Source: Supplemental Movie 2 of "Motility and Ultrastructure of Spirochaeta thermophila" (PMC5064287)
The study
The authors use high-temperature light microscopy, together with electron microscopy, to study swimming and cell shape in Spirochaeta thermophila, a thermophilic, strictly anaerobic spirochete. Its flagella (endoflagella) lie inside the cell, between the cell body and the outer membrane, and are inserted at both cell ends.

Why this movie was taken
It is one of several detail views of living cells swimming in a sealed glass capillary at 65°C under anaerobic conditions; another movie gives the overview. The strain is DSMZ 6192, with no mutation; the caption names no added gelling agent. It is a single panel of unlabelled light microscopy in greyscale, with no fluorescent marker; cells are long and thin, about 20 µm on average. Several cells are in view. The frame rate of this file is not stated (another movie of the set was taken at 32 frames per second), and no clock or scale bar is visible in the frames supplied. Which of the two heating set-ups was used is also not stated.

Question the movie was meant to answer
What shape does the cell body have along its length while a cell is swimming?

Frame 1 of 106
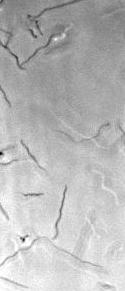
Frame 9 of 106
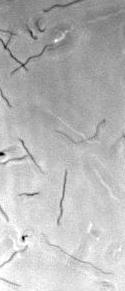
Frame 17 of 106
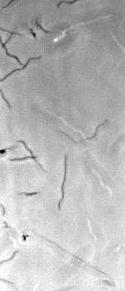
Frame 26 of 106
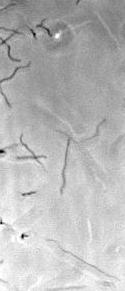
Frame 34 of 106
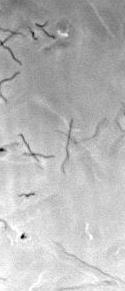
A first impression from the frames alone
The strongly bending end seems to belong to one pole, whichever way the cell travels. Seen: the oblique cell's upper end hooks while it flexes in place, while that end leads (frames 34–44) and while it trails (frames 63–74 and 83–105). The neighbour's right end bends while leading (frames 26–34) and while trailing (frames 44–63). Their opposite ends look straighter throughout. This differs from a simple rule in which the rear bends because it is the rear. Known: in Leptospira, end shapes differ and can switch with motor direction. Inference: here a lasting difference between poles (old versus new end, flagellar number or length) or one end held near the glass could matter more than travel direction. Caveat: the quieter ends are often fainter and may hide bends.

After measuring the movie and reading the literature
Bent end usually trails; one cell differs
In this heat-loving spirochete the bent end is usually the trailing one (113 of 142 swimming stretches), while the cell the first reader picked out does keep bending more at one end in both directions, as did 5 of the 15 reversing cell tracks.

What could not be tested comes first. These movies carry no marker of old or new pole, do not show flagella, and do not reveal whether an end is stuck, so the cause of any one-ended bending is open. The neighbour cell could not be measured. All five movies appear to be one recording: Movies 2 and 3 are pixel-matched crops of Movie 1.

A spirochete has a flagellar motor at each end, so which end bends can tell whether shape follows swimming direction or a difference between the poles. The first reader saw an oblique cell whose upper end kept bending whichever way it went.

For that cell the description holds. Its upper tip bends roughly twice as much as the lower when stationary, leading or trailing. Focus helps the impression, because the lower end is often faint, but with equal darkness in frames 63-80 the values are still 20.8° and 12.3°; the upper end trails there. Following the same cell back through Movie 1, where it is isolated for 3.5 seconds before the clip, the same end is more bent in both directions. Its bending halved in the first leading spell and not in the second.

Across the field, direction is the larger influence. The trailing end was more bent in 113 of 142 segments, in 78 of 91 focus-matched tracks, and in 70 of 80 runs where both ends travelled over 25 px. The tracks are fragments of fewer cells. At reversals, bending shifted toward the new trailing end in 14 of 15 tracks, and still in 14 of 15 when both ends had to move together. The upright cell in this movie shows the rule plainly.

The rule is not complete. The more bent end swapped as predicted in only 9 of 15 reversing tracks. It stayed the same in 5 of 15, the oblique cell among them, and swapped the wrong way in 1. So the reader's idea is partly right: some cells carry a lasting one-end bias, and in the oblique cell it exceeds the direction effect (0.41 against 0.19). It does not outweigh direction in most cells measured.

The oblique cell shuttles slowly near a dark particle, so a locally held or crowded end is my leading explanation, but its end lies a median 27 px from the particle centre and contact was not seen.

The source paper describes half-straight, half-spiral cells (Figure 5) without saying which half leads, and assumes equivalent ends (Figure 2). In Leptospira, end shape is known to follow direction (PMC7225975), so this is a new case of a known kind.

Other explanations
- LASTING POLE DIFFERENCE IN THE OBLIQUE CELL (old/new pole, flagellum length). For: same end more bent in both directions over about 6.8 s; 5 of 15 reversers keep the same end. Against: no pole marker; bending fell by about half in its first leading spell. About 0.25.
- POLE DIFFERENCE OUTWEIGHING DIRECTION IN MOST CELLS. For: end-specific part exceeds direction part in 5 of 15 tracks. Against: the other 10 of 15, and the trailing bias in 113 of 142 segments. About 0.07.
- LOCAL CONSTRAINT. For: slow shuttling; the upper end is the nearer to a dark particle. Against: its median distance to the particle centre is 27 px, so contact is not shown, and two of the other same-end tracks (81 and 113) lie 60 px or more from any detected particle. About 0.45.
- FOCUS OR TILT. For: the lower end is fainter in most frames; Movie 1 track 10 also has a darker upper end (-48 vs -32). Against: matched darkness in frames 63-80 still gives 20.8° vs 12.3°, but the upper end trails there. In the strictest focus matching the oblique cell drops out of the reverser list. About 0.15 as whole cause.
- REPEATED MOTOR SWITCHING WHILE NEARLY STALLED, so front and rear are ill-defined. About 0.15; overlaps with constraint.
- TRACE ERROR AT THE CROSSING: real in some Movie 2 frames, cannot explain the isolated Movie 1 stretch.

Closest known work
- NEAREST: PMC7225975 (review, opened, passages). Leptospira swims with spiral front and hooked rear, and exchanging end shapes reverses swimming. Same: end shape follows direction. Differs: here the front is straighter and the rear wavier, in a species with overlapping flagella. It also describes Borrelia wriggling or lunging while partly fixed (possible analogue of the oblique cell) and asymmetric FliG1 localisation in Borrelia (nearest support for a pole difference).
- PMC5064287 (source, opened). Same cells and half-straight shape; no link to direction or pole.
- PMC7434897 (opened, passages). Leptospira with one end in gel reverses more often; pole-fixed bending not measured in the passages read.
- PMC4820103, PMC5953323 (search abstracts only, not opened). Leptospira mutants losing hook or spiral ends.
Left as new: the measured trailing-end bias in S. thermophila, and that 5 of 15 reversing tracks keep the same more-bent end. Searches of titles and abstracts found neither in this species; older non-open spirochete work was not reachable.

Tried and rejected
- Comparing the neighbour's two ends: not possible (crossing, hidden left end).
- Oblique-cell traces at about frames 40-52 and some after 95: excluded, path jumped to the neighbour.
- Gyration rate from the upper-tip bend: no dominant peak (largest, 12.6 Hz, holds 7% of power), so none is claimed.
- Other movies as replicates: rejected, crops of one recording.
- My earlier wording that only 1 of 6 strongly biased reversers kept its end: true for that subset, but the full count is 5 of 15 and is now given.
- Midpoint speed alone, since bending can shift the midpoint: replaced by tests requiring both ends to move. With long travel both ways only 4 reversing tracks remain; all 4 shift as expected, one by only 0.08 px.
- Attachment to a particle as shown fact: withdrawn, the end lies a median 27 px from the particle centre.

